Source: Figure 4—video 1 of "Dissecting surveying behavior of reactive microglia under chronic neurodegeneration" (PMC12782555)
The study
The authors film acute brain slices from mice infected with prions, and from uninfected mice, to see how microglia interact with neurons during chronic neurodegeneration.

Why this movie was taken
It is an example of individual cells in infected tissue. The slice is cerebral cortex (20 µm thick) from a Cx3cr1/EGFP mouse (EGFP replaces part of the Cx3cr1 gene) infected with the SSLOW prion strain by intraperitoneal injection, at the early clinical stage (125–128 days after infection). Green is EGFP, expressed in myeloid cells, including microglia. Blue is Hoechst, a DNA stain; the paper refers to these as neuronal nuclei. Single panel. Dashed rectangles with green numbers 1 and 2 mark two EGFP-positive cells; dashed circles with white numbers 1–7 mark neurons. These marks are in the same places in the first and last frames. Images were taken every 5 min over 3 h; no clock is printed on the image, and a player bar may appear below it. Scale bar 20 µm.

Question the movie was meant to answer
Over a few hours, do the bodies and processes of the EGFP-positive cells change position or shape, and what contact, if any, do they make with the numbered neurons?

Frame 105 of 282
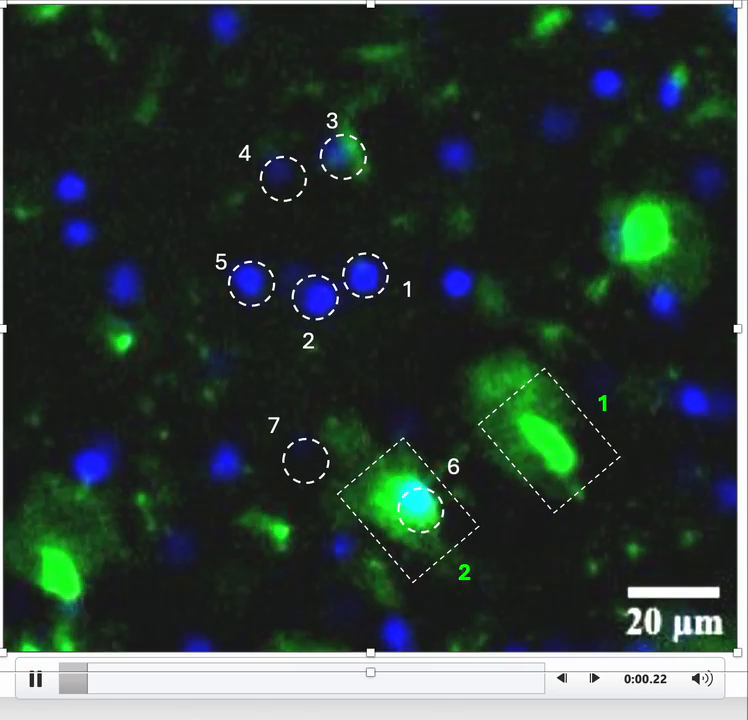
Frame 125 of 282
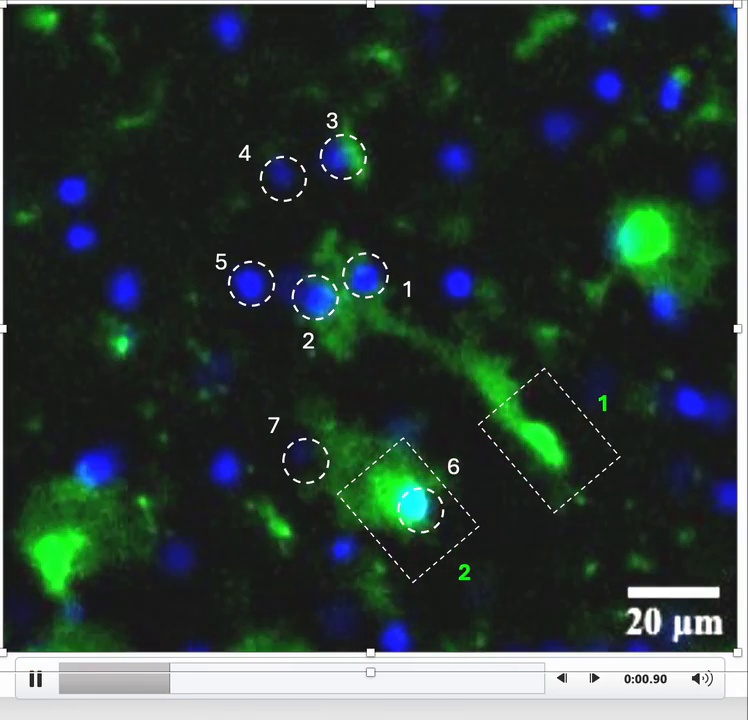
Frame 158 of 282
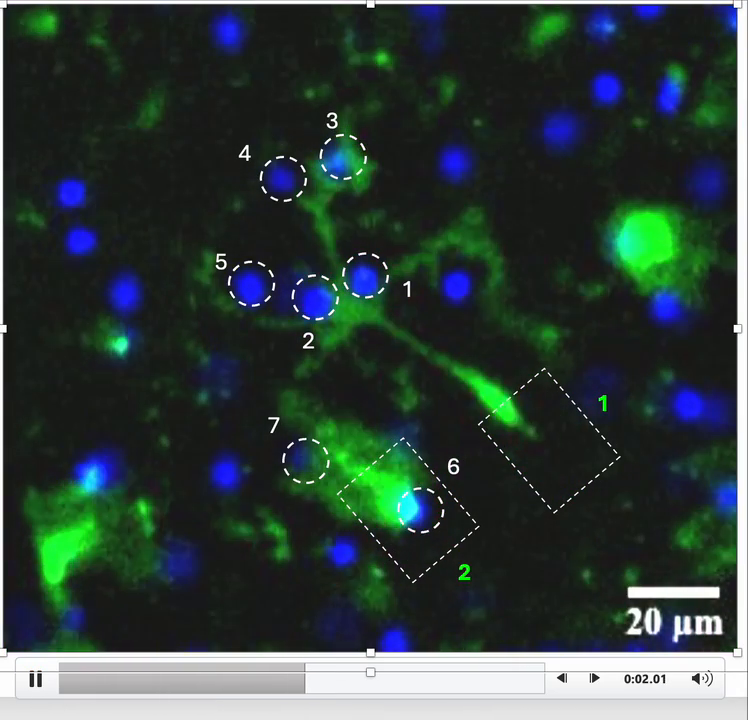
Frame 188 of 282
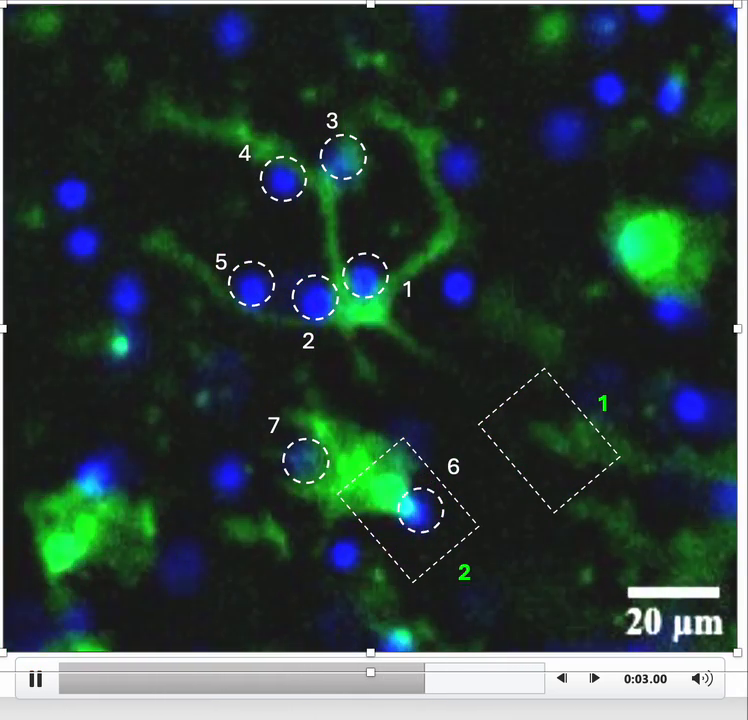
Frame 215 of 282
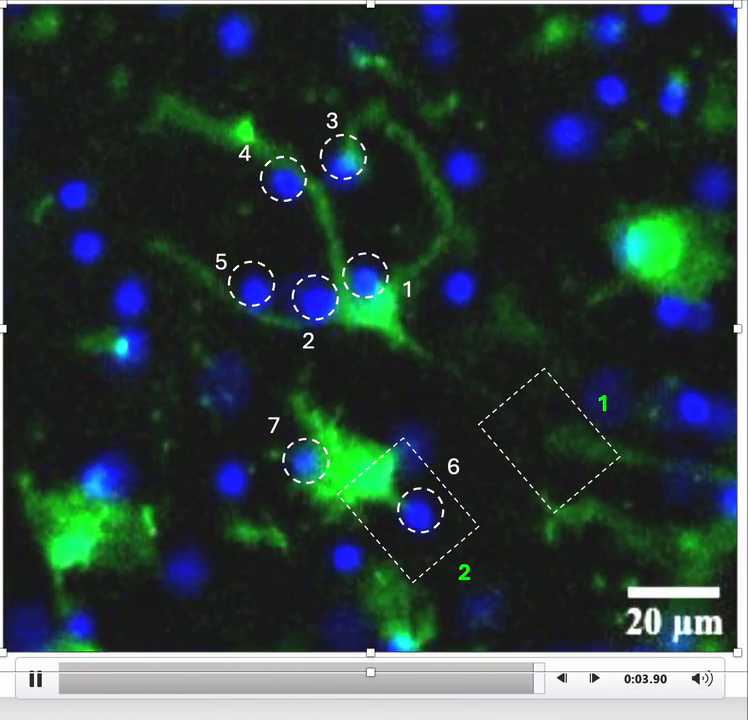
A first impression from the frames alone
Cell 1's body waits about 45 min after first contact, then slides in one burst as a thin rod. Seen: the process reaches neurons 1 and 2 by about 35 min on the player bar, but the body advances only a few micrometres until about 80 min. It then covers most of its path by about 105-110 min. In frame 165 it is a straight rod, roughly 23 µm by 5 µm, aligned with the stalk, and by frame 172 it is compact. No lasting tail remains on the path. Inference: a delay followed by sudden translocation suggests a commitment step, such as building anchorage or contractile tension, and the nucleus must deform strongly. The jump resembles translocation of the cell body in migrating neurons.

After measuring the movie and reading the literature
Microglia's body lags, then rushes along its process
In a prion-infected brain slice, one microglia-like cell touched two neurons with a long process, kept its body almost still for about 45 minutes, then accelerated along that process as a thin rod and settled beside the neurons; the source paper already describes and pictures this extend-then-move sequence, although in the parts read it does not measure the delay or the burst.

The mechanism cannot be tested here: no stalk cut, no myosin inhibitor, no nuclear or centrosome label, 5 min sampling. What can be tested is the movement itself.

A reactive microglia-like cell in a prion-infected cortical slice reaches two neurons with a broad process and later brings its body to them. The wait and the slide are real in this cell. The file contains 37 distinct images, as expected for 3 h at 5 min, and the field hardly drifts. Green signal appears around neurons 1 and 2 at 35-40 min. The rear of the body then advances only 2.2 um by 80 min. It covers about 47 um in the next 35 min, with a largest step of 17 um in 5 min, at any brightness threshold tried. At 105 min the body is a rod about 22 um long and 3-4.5 um wide; at 115 min it is compact.

Several measurements go against the first reader's interpretation. The slide builds up over about 25 min. The body was already creeping before contact and slowed afterwards. Coverage around neurons 1 and 2 falls before or as the slide begins, which does not suggest a growing hold. Meanwhile the stalk thins, and coverage near neuron 3 rises at 80-85 min. That order was seen once and not measured elsewhere.

Across the infected cells tracked, 4 of 4 sit nearly still and then move fast, but they were chosen as movers, and only 2 of 4 form a clear rod. Figure 5-video 3 is the closest repeat; Figure 4-video 3 has a gentler cell and one that moves in two steps after a short lead. Contact was timed only in the main movie. In Figure 4-video 5, by eye, one cell moves almost continuously and another keeps a long stalk without following it. Twelve uninfected somata show no comparable jump.

The best explanation is ordinary two-step migration. The paper says so: process extension followed by somal translocation, likened to embryonic microglia. Its Figure 4a displays this cell parked at 50 and 80 min and elongated at 100 min. In what I read it does not measure delay, acceleration or rod. Migrating neurons move similarly, and there process extension raises membrane tension that triggers rear contraction; extending that here is inference. Most source figures other than 4 and 7 were not opened as images, and Smolders 2017 was not opened. The observation stands for one cell; the commitment step and strong nuclear deformation are not shown.

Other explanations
(a) Contact with neurons 1 and 2 triggers a timed commitment step: about 10%. For: a clear delay in 1 cell. Against: creep before contact, slowing after; coverage at both neurons falls before or at the slide; lag varies; in Fig 5-video 3 the soma stays put for over 100 min while its processes lie among several nuclei.
(b) Release depends on stalk remodelling or a further hold near neuron 3: about 15%, a refinement of the main explanation. For: stalk thinning and the neuron 3 rise at 80-85 min. Against: 1 event; not measured in the other 3 tracked cells; neuron 4 coverage rises only about 140 min and neuron 5 only weakly and briefly from 120 min, so at most one further hold precedes the slide.
(c) The soma was mechanically blocked, then squeezed through a gap: about 20%, not exclusive. For: narrowing and acceleration. Against: no fixed constriction visible; narrowing moves with the cell.
(d) Artefact of focus, drift, splicing or another cell entering: under 5%. Drift negligible, frame count right, kymograph continuous. Movement in depth may bias speeds.
(e) Steady creep: under 5% for wait versus slide (rear-edge rate differs about 25-fold), but finer jumps within the slide cannot be excluded at 5 min.

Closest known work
NEAREST, opened: PMC12782555 (source): same cell and same two-step sequence shown. Left as new: the measured lag, the acceleration profile, the rod dimensions and the order of stalk thinning and neuron 3 coverage, all in 1 cell.
PMC11790904 (opened, first part): olfactory interneurons; leading-process extension raises membrane tension, opens Tmem63b, triggers calcium influx and rear actomyosin contraction that moves the soma. Same kinematic logic with mechanism, in neurons; cites a threshold process length.
PMC9674339 (opened, passages): zebrafish microglia; the centrosome moves into one branch before engulfment. Same idea of a committed branch, but phagosomes come back to the soma.
PMC6855094 (opened, passages): zebrafish tauopathy; microglial bodies become highly mobile; no lag-then-slide in what was read.
PMC13365027 (opened, passages): aged mouse microglia with more soma mobility; no lag in what was read.
PMC8732885 (opened, passages): review of embryonic microglia migration; soma translocation mentioned, no lag.
Not opened: Smolders et al. 2017, Glia, known only from the source's citation and a reference list; it may already contain the lag.

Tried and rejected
Drift, focus jump and splicing as causes (none large enough). Threshold or saturation as cause (same timing at five thresholds). Centroid tracking of cell 1 at 35-65 min (bright stalk material pulls it about 5 um forward); rear edge used instead. Nuclear squeezing from Hoechst (too weak). A strict contact trigger (creep before contact, coverage falling before the slide, variable lag). Tracks of Fig 4-video 3 cell 1 after 145 min (tracker left the cell). Centrosome, calcium and myosin were not available in this movie. Not done because the call budget was used up: contact timing, stalk width and neuron coverage in the other movies.

